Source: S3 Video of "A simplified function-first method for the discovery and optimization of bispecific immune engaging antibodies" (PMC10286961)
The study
The authors build a plasmid in which either binding arm of a bispecific T-cell engager (BiTE) can be swapped, produce the BiTEs in HEK293T cells, and test the unpurified supernatants on T cells mixed with tumour target cells.

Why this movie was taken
It belongs to a set of eight combining four BiTEs with two target lines. Here 10 000 expanded primary human T cells and 2000 U87vIII human glioblastoma cells (EGFRvIII-positive, CD19-negative) share a well with raw supernatant containing F269-OKT3, a BiTE with an EGFRvIII-binding arm (F269) and a CD3-binding arm (OKT3). Target cells stably carry a red fluorescent protein in the nucleus; T cells are unlabelled and seen only by phase contrast. Single panel, red overlaid on phase contrast, Incucyte imaging. The caption says hourly images; the printed clock runs from 0 h to 2 d 18 h (66 h). Field 0.94 x 0.64 mm; scale bar 400 µm.

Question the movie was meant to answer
With this BiTE present, what happens over time to the red-labelled target cells and to the unlabelled T cells around them?

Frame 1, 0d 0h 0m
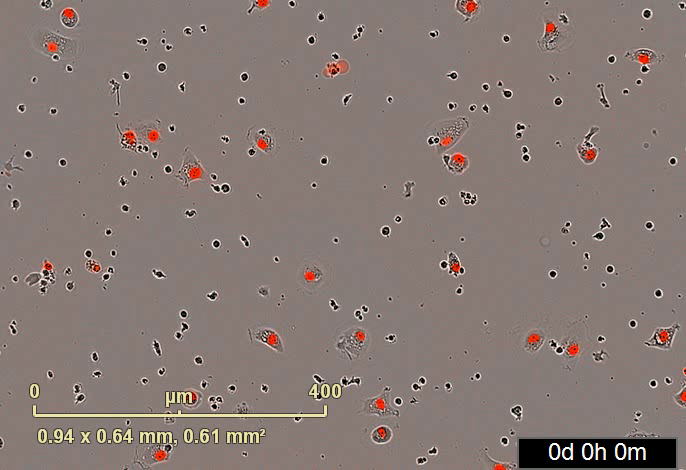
The well holds two cell types that ordinarily would mostly ignore each other. U87vIII glioblastoma cells are large and adherent, and each nucleus carries the fluorescent protein, so every labelled nucleus marks one target. The small unlabelled cells are expanded human T cells. A T cell normally kills only when its receptor recognises peptide–MHC. F269-OKT3 bypasses that step: one arm holds EGFRvIII on the tumour cell, the other holds CD3, so any T cell can be pulled into a cytolytic synapse. In other systems this triggers perforin and granzyme release, target apoptosis, cytokine secretion and T-cell proliferation. The movie tests whether unpurified supernatant is enough to do this.

At time zero the system is largely unengaged. Roughly thirty targets are present, most spread with thin lamellae and compact, bright nuclei, and a few rounded, which could mean incomplete spreading, mitosis or stress. T cells are scattered singly or in small groups, many round and some elongated as if polarised for crawling. A few already touch targets, but contact alone does not show a synapse. One target has label spilled through swollen, bleb-like lobes, and a few are shrunken or fragmented; these probably reflect plating damage or very early killing, and set a background of death to subtract later.

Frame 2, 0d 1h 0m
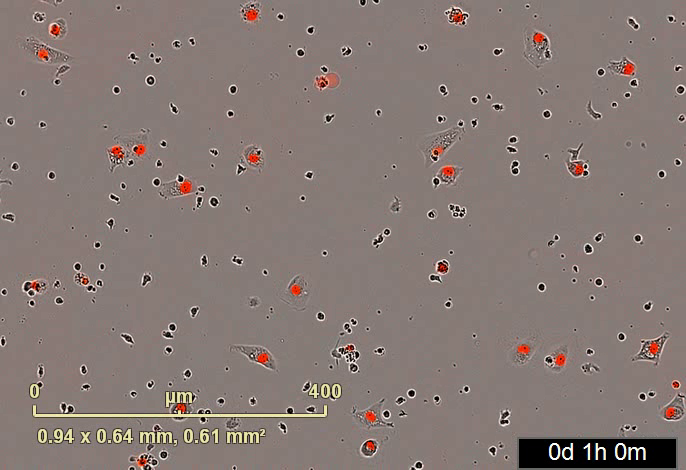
The first targets are dying, fast enough to suggest that the expanded T cells arrived with lytic granules ready and needed only a bridge to the tumour cell. The clearest case is a glioblastoma cell in the lower centre: spread with a broad lamella an hour ago, it has collapsed into a small, blebbed body with its label condensed and T cells clustered around it. Targets at the upper and lower edges have also contracted into knobbly clusters. Detachment plus blebbing fits apoptosis, probably granzyme-driven, although fragile, newly plated cells could die this way too, and one interval cannot separate the two.

Most targets remain intact, and several have elongated or spread further, so the well is not generally toxic. T cells now lie against or over some of these healthy cells, including one beside the nucleus of an elongated target. They could be scanning or forming synapses; their duration and outcome will tell. T cells remain mostly dispersed, with no evident expansion.

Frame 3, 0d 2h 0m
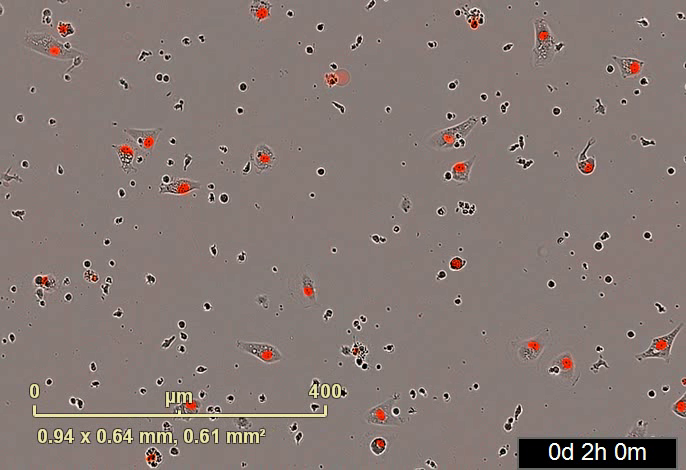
Killing continues one target at a time, and the glioblastoma cells differ widely in how far they have got. Near the upper left edge, a target that was rounded an hour ago now has a knobbly, blebbed outline, consistent with apoptosis. The collapsed lower-centre target has kept little label, as if its nucleus is breaking up or leaking.

Touching is not yet the same as killing. On the right, a target that has been rounded since the start still has an elongated T cell anchored to its edge by a broad base, as in the two earlier hours, yet it shows no blebs. One of the paired targets at lower right still carries a T cell from the previous hour, now apparently two cells or a doublet, yet it keeps a broad lamella and an intact nucleus. T cells also remain beside the nucleus of the elongated upper target, which is still spreading. Synapse formation or lethal damage may simply need longer. Other targets are still spreading, and T cells remain dispersed, without clear clustering or expansion.

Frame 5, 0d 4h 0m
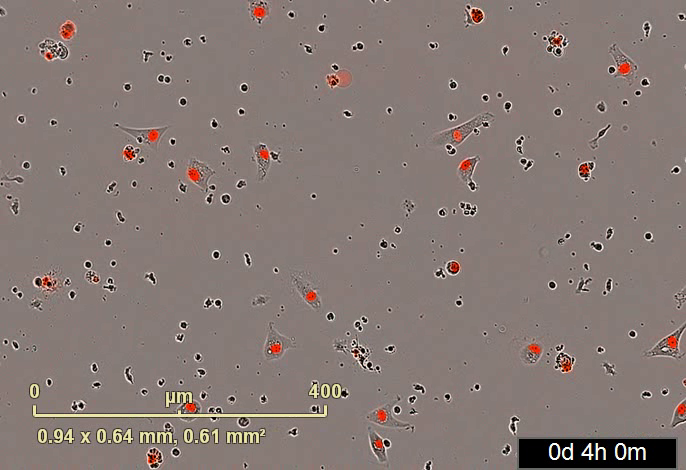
Killing is now catching up with contact. The lower-right target that earlier carried T cells without harm was still broadly spread at 3 h with T cells at its side, then collapsed into a blebbed, labelled knot by 4 h. This fits hours of scanning, synapse formation or repeated sublethal hits, followed by rapid apoptotic execution. Its neighbour remains intact, arguing against a purely soluble toxin.

The spread targets near the upper-left and upper-right edges have also collapsed. The elongated T cell left the rounded right-hand target by 3 h, and that target was blebbed by 4 h, so damage may take effect after the cell that delivered it has moved on. One member of the left-hand pair, retracted and granular since the start, has become a knobbly ball with its label in separate spots; this looks like apoptosis, though a dividing or reversibly injured cell could also round up. The already blebbed upper-left target has become a smoother, swollen body, perhaps through secondary membrane failure.

Rounding alone is not fatal: one round lower-centre cell has spread out despite an adjacent T cell. The elongated upper target also survives persistent contact. T cells remain dispersed, with no visible expansion, so the killing so far is probably the work of the effectors initially added.

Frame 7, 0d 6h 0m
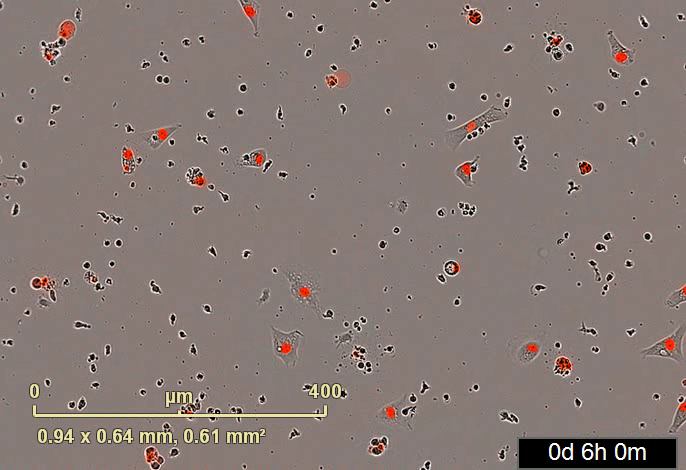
Killing is still spreading cell by cell, and the slow step seems to come before execution. In the left half, a target with T cells at its margin stayed spread until 5 h, then became a blebbed ball within the next hour, its label pushed to one side. The smaller of the two lower-centre targets, touched by a T cell at 4 h, was a compact knot by 5 h while its neighbour remained spread. Both fit apoptosis after engagement, probably granzyme-driven, though the synapse itself is not resolved.

A collapsed shape is not proof of death, however. The left-hand pair member that was a knobbly ball at 4 and 5 h has spread again by 6 h, with its main nucleus and a second, smaller labelled body beside it. That fits repair after sublethal blebbing with some nuclear fragmentation, or a faulty mitosis. The top-edge target, compact and granular until 4 h, has also elongated. Another contacted target has shortened and turned granular around a still-bright nucleus, so it may be next, while the elongated upper target stays spread under several T cells.

More T cells now look elongated or tailed, suggesting active crawling; whether the BiTE drives this cannot be told here. There is still no clear expansion.

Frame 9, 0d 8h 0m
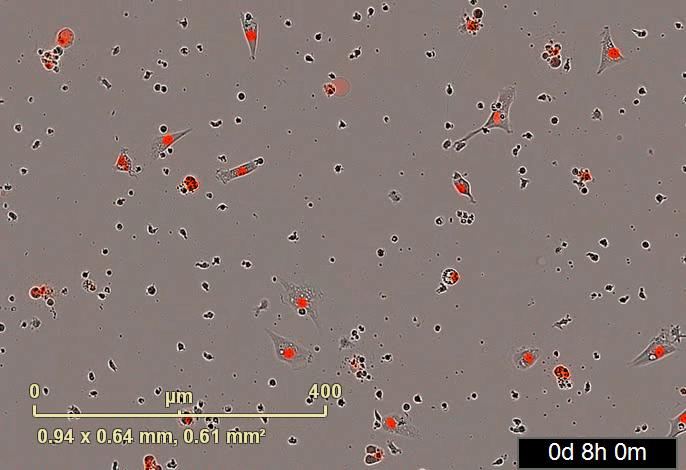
Killing has paused: no spread glioblastoma cell clearly collapses within view during these two hours, and most survive, so the most easily killed targets may already be gone. A spread target that moved in at the right edge had turned granular by 7 h and was out of view at 8 h, so its fate is unknown. Meanwhile, the left-half target that blebbed by 6 h shows label throughout its body by 7 h and is smaller at 8 h, consistent with nuclear breakdown and late apoptosis. Other corpses are breaking up, with T cells beside them.

Contact still does not predict the outcome. The granular target I suggested might be next has instead re-elongated, despite a T cell at its tip, so that shortening was reversible. The left-hand pair member that had respread has drawn in again. The long-resistant upper target held its shape to 7 h, then drew its body toward one end, leaving a thin tail with T cells on it: migration or early retraction. Its neighbour has narrowed too, but keeps a bright nucleus. T cells keep changing position, without visible expansion.

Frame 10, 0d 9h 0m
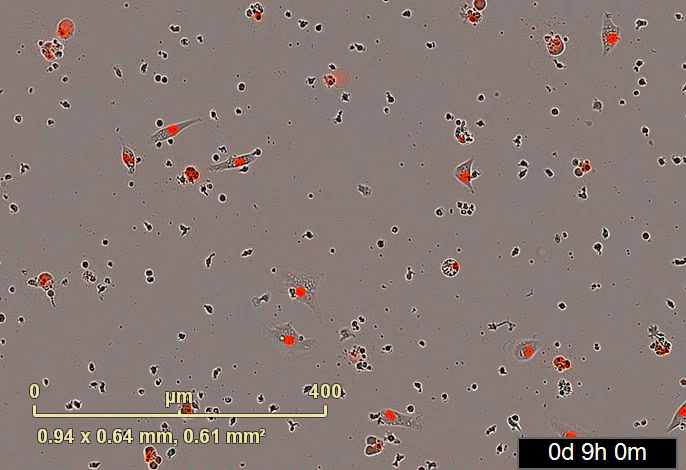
Killing has picked up again, so the lull at 8 h was probably chance among few cells rather than exhaustion of the easily killed targets. At least three spread glioblastoma cells collapsed within this hour. The long-resistant upper target is now a small blebbed cluster with little label, lying where T cells sat on its thin tail. Its narrowing was therefore probably early retraction, and its survival looks like delay rather than lasting resistance. The broad lower-right target with T cells at its margin, and the elongated one at the top edge, also became knobbly, labelled remnants. This fits delayed apoptosis after granule delivery, perhaps once sublethal hits accumulated.

The narrowed neighbour has spread again despite a T cell at its side, and both lower-centre targets keep broad lamellae and bright nuclei while touched. Some older corpses have swollen with diffuse label, suggesting secondary membrane failure. T cells remain mostly dispersed and motile, without clear expansion, so the initial effectors still suffice.

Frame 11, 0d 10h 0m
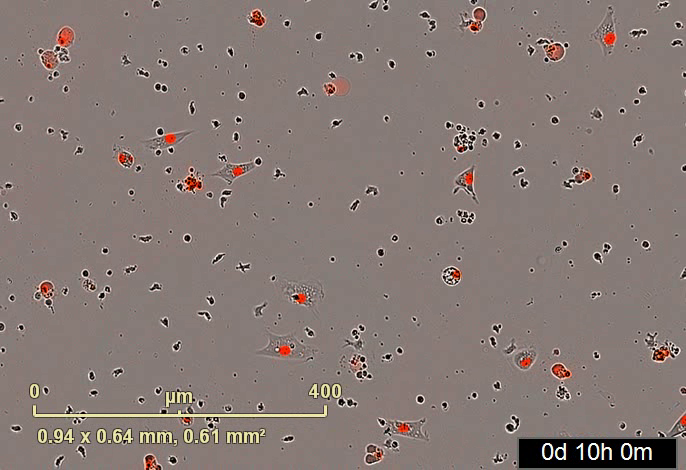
Few targets die in this hour, and the main change is further breakdown of those already hit. The left-hand corpse, a rounded, labelled ball at 9 h, has broken into a ragged cluster of small bodies, consistent with apoptotic fragmentation. Another, at lower right, has gone from knobbly to smooth and swollen, probably as its membrane fails.

Two glioblastoma cells may be next. The left-hand pair member that once recovered from blebbing has lost its thin process and rounded into a granular body. The lower-right spread target has pulled in its lamella to an oval, with a T cell beside it. Earlier retractions have reversed, so neither is certain to die.

Several contacted targets are holding on or spreading. The re-elongated left-half target has broadened with a T cell still at its tip, and the lower-centre pair keep compact, bright nuclei, one with a T cell persistently beside its nucleus. T cells keep crawling and changing shape, without clear expansion, so lethal engagement still looks intermittent.

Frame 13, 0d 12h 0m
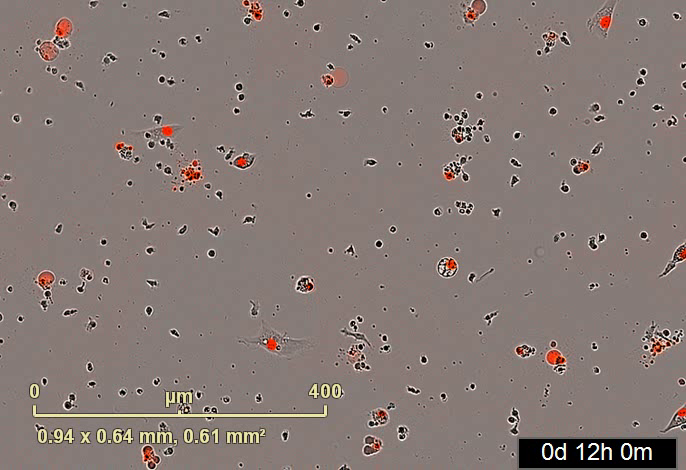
Killing surges: about five glioblastoma cells complete their collapse in two hours, leaving only a handful spread. The lower-centre target with a T cell persistently beside its nucleus first lost lamella and turned granular by 11 h, then became a blebbed ball by 12 h. This fits late commitment to apoptosis after prolonged contact. The spread target at the bottom was already round by 11 h, so execution can also take under an hour. The upper target that respread at 9 h, beside the remains of the long-resistant cell, drew in by 11 h and is a blebbed knot with T cells on it by 12 h, so its earlier recovery was only temporary.

Both targets I flagged, the lower-right oval and the rounded left-hand pair member, are now blebbed clusters, so those retractions were early injury. The left-half target with a T cell at its tip has drawn in to an oval, but its nucleus remains bright.

The other lower-centre target put out spiky processes at 11 h, then partly respread. The left-hand elongated target holds its shape although more T cells now gather along it, perhaps by local recruitment or chance. A swollen corpse near the top right has lost most of its label, probably through rupture. T-cell expansion is still not evident.

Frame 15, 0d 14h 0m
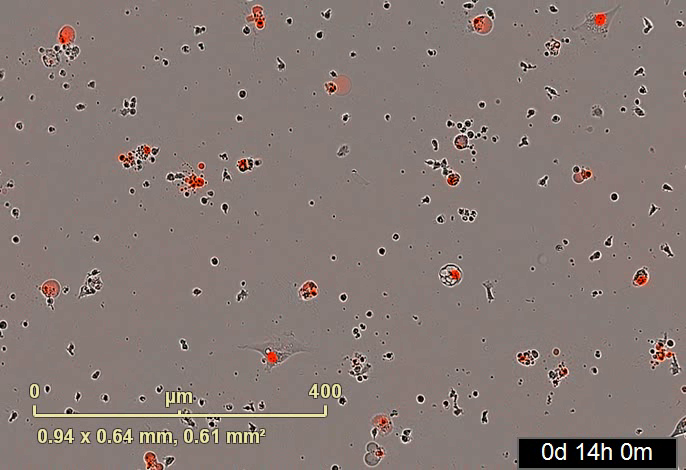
The glioblastoma population is nearly spent, with only two spread cells clearly left in view and a third cut off by the lower-right edge. The left-hand elongated target that T cells had gathered along still held its shape at 13 h, then collapsed by 14 h into a blebbed, labelled cluster. This again fits slow commitment followed by abrupt apoptosis. The oval left-half target was already a knot by 13 h, so its retraction was early injury. The tapered right-edge target has rounded and turned granular, probably the next loss.

Older corpses are moving past apoptosis. The swollen lower-right body lost its label and broke into small pieces within an hour, consistent with membrane rupture, while others are swelling. Falling label therefore trails death by hours.

T cells have bunched around one faded remnant at left, perhaps held by residual antigen or by each other. The lower-centre target stays spread despite T-cell contact. T-cell numbers show no clear rise.

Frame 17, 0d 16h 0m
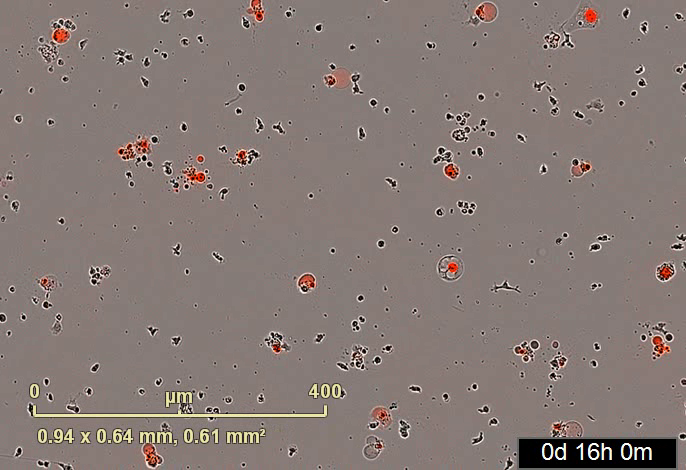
The T cells have now all but cleared this field: the upper-right cell is the only clearly spread glioblastoma cell left. The lower-centre target, which survived hours of contact and one earlier retraction, was still spread at 15 h and by 16 h is a small blebbed knot with T cells against it. This again suggests slow commitment followed by rapid apoptosis. The rounded right-edge target re-elongated and moved at 15 h, then became a blebbed ball. Its first rounding was therefore not terminal, though its death came soon after. The target cut off at the lower-right edge is no longer visible, so its fate is unknown.

The last spread cell has broadened and keeps a bright nucleus, with T cells at its margin. The left-hand swollen corpse has shrunk and lost most label, consistent with rupture. Near the centre, a vacuolated, rounded target still holds concentrated label, perhaps a slower, ballooning death. T cells keep crawling and regrouping, without clear expansion.

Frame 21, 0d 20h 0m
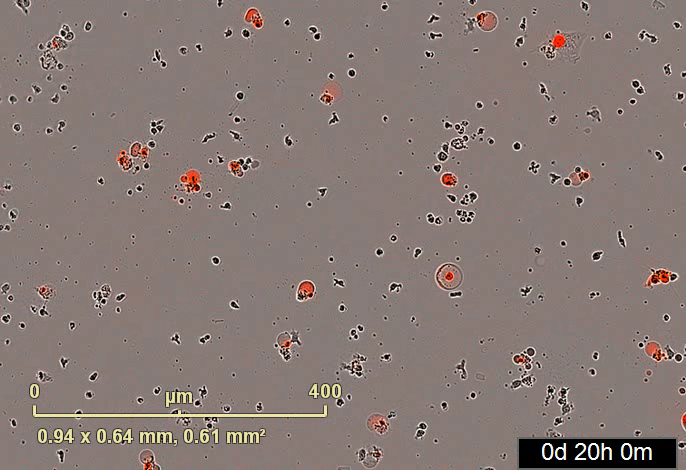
The effectors have run short of targets, so this interval is mostly the slow aftermath of killing. The last clearly spread glioblastoma cell survives: it crawls about 45 µm onto the pale, lobed remnant of a neighbour killed earlier and stays beside it with a bright nucleus, though its lamella now looks more granular. T cells touch it on the way, but none is clearly held at its margin by 20 h.

Elsewhere, corpses are losing membrane integrity, each on its own schedule. The bright upper-left body lost most of its label by 17 h. The lower-centre knot rounded into a labelled ball at 18–19 h, then ballooned and paled by 20 h. The lower-right remnant put out a swollen, diffusely labelled lobe. All fit secondary necrosis after apoptosis.

The vacuolated central target lost its large vacuoles while label spread through its body around a shrunken core. Its nuclear envelope has probably failed, yet the cell has not burst, which supports a slower, ballooning death.

T cells still crawl and change shape, and loose groups persist near debris. Clear expansion is not yet visible; in other cultures, division after activation typically takes about a day or more to begin.

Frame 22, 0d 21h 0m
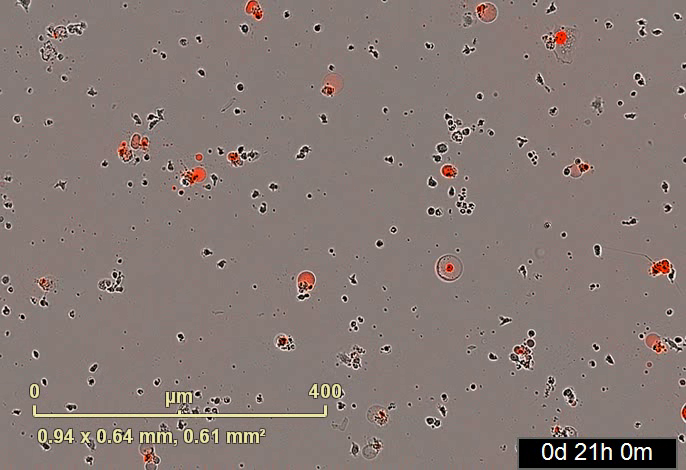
The last spread glioblastoma cell in the upper right now looks injured. Its lamella has narrowed and turned coarsely granular where it lies against its dead neighbour's remnant, while its nucleus stays bright and compact. No T cell is clearly at its margin, so any injury was probably delivered earlier. This resembles the retraction that preceded other deaths, but some of those cells recovered, so it is not yet lost.

Among the corpses, membrane failure is uneven. The diffusely labelled balloon on the bright left-hand cluster, which had grown over the preceding hours, swings from one side of the cluster to another but keeps its label, so its membrane still holds while the corpse is turned, perhaps by the T cell against it. The balloon on the mid-field corpse has enlarged. A swollen body near the bottom has lost much of its diffuse label within the hour, consistent with leakage or rupture. The ballooned central target barely changes, so its membrane is also still holding.

A long, thin strand, faint an hour ago, now clearly joins the right-hand remnant to a T cell, perhaps a membrane tether or retraction fibre; its origin is not resolved. T cells remain motile, without clear expansion.

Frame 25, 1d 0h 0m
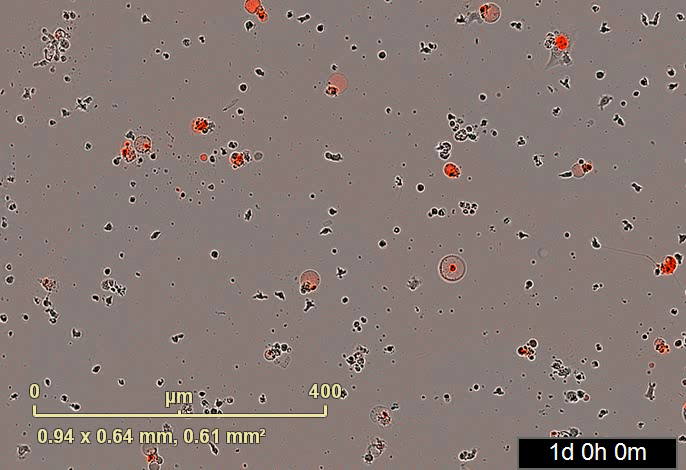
The last spread glioblastoma cell has recovered somewhat, so its injured look was not yet commitment to death. It pulled in most of its lamella by 22 h, then extended pointed, granular processes again by 24 h. Its nucleus is still bright and compact, the dead neighbour's remnant lies at its side, and a T cell is now against one process. It may be taking sublethal hits and repairing them, or its synapses may be weak; the movie cannot distinguish these.

The corpses keep failing one by one. The lower-right lobe paled and shrank to a small stub by 23–24 h, and the lower-centre and left-hand balloons paled too, so all three look more like gradual leakage than bursting. The bright left-hand cluster lost its balloon, and at 24 h a similar body lies about 70 µm away with debris left behind. It is probably the same corpse, detached and drifting or dragged by T cells. The ballooned central target stays intact.

T cells remain motile in loose groups. After a day, expansion is still not clear.

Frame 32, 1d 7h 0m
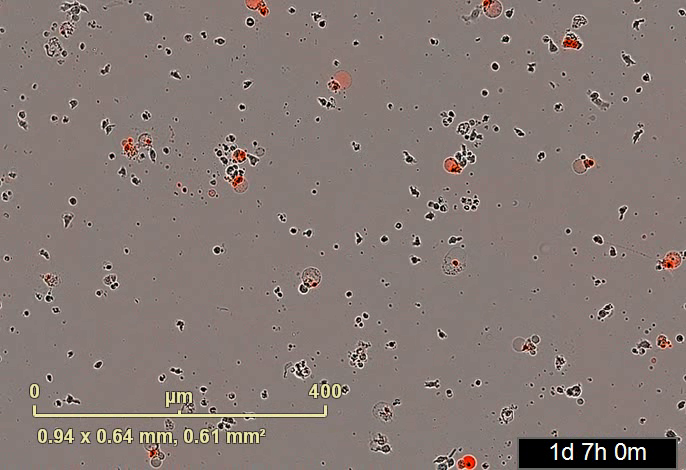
The last clearly spread glioblastoma cell has now died, so its recovery at 24 h only postponed death. It kept pointed processes and a compact nucleus until 26 h, was a compact, rounded, labelled knot by 27 h, and has not respread. Only its dead neighbour's remnant lies clearly against it at the hour of collapse; T cells gather on it by 29 h. The lethal hit probably came earlier, or between frames, and ended in abrupt collapse, as expected for apoptosis.

The vacuolated central target held its membrane until 27 h, then became a pale, granular ghost with a labelled core by 28 h. This completes its slow, ballooning death by rupture. Other corpses are swelling or losing diffuse label.

T cells appear to haul corpses about: the displaced left-hand corpse zigzags tens of micrometres an hour with T cells attached, ending against another remnant, while neighbouring corpses stay put. That favours dragging over drift, probably through retained adhesion or BiTE bridges. A rounded, labelled cell accompanied by T cells has also entered at the bottom edge. T cells remain motile, without clear expansion.

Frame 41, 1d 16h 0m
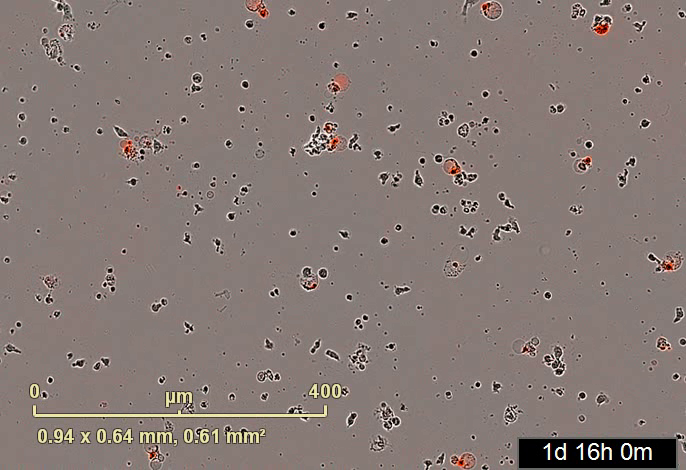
With no spread glioblastoma cell left to kill, the T cells mainly rework the dead. The displaced left-hand corpse and the remnant it met now travel as one unit with a knot of T cells. They shift slightly back until 34 h, then move about 120 µm toward mid-field by 40 h, while nearby swollen corpses stay put. This strengthens the case for dragging, and shows that T cells can remain attached to dead targets for hours, perhaps through retained EGFRvIII–BiTE–CD3 bridges or sticky debris. The last target to die has also shifted about 40 µm with T cells on it and shows no sign of respreading.

The rounded bottom-edge cell stays strongly labelled until 38 h, then is pale and granular by 40 h, consistent with membrane failure. The right-edge remnant has lost much of its diffuse label too, and its long strand is gone.

A few T cells look large and round, possibly activated blasts, but numbers show no clear rise.

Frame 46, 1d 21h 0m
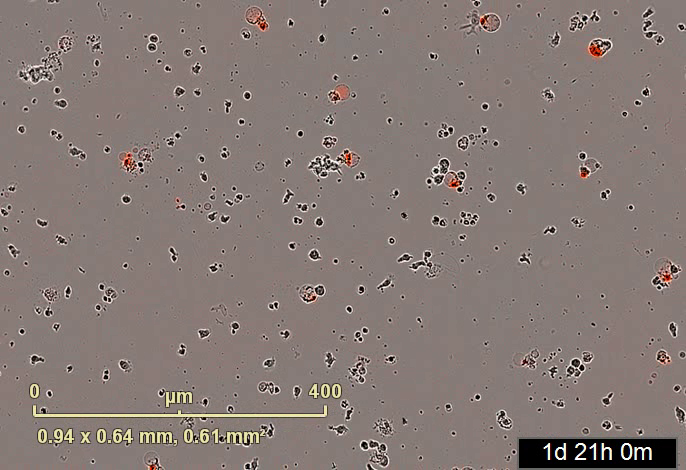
The T cells still gather on dead glioblastoma cells, although nothing spread is left to kill. A swollen corpse right of centre began with a few T cells on one flank; they covered more of it by 43 h and ringed it by 44–45 h, while it kept concentrated label. Crawling T cells also reached the unlabelled granular ghost below, and a compact knot built up beside the upper-left remnants. Residual EGFRvIII–BiTE–CD3 bridges could hold them, but so could sticky debris or T-cell adhesion, since even a ruptured ghost gets visits.

The mid-field T-cell knot partly separated from its labelled corpse by 43 h, then lay against it again at 45 h. "Travelling as one unit" was therefore too strong: the attachment is loose, and long-range dragging has stopped.

Several swollen corpses barely change, so persistent label does not mean survival. More T cells look large and round, possibly blasts, but their numbers show no clear rise.

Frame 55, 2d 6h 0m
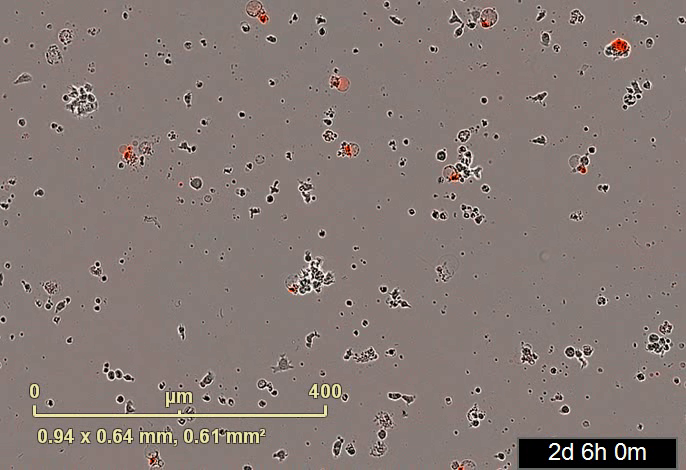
The T cells now move as cohesive groups that do not need a labelled corpse to hold them. The mid-field knot detached from its corpse by 46 h and crawled about 150 µm as a compact, spiky mass, while that corpse barely moved. By 52 h the knot had reached another swollen corpse lower in the field, which had shifted slightly by 54 h. Adhesion between activated T cells, perhaps LFA-1–ICAM-1, probably holds the group together, although unlabelled debris could lie at its core. This weakens my idea that BiTE bridges to dead targets were the main tether.

The T cells ringing the right-of-centre corpse largely left by 48 h, clumped nearby, and were back against it by 51 h, so that contact is reversible too. The upper-left knot also moved away from its granular ghosts between 52 and 54 h. The right-edge corpse has left view with T cells attached. Several corpses keep their label, but no spread target has reappeared and T-cell numbers show no clear rise.

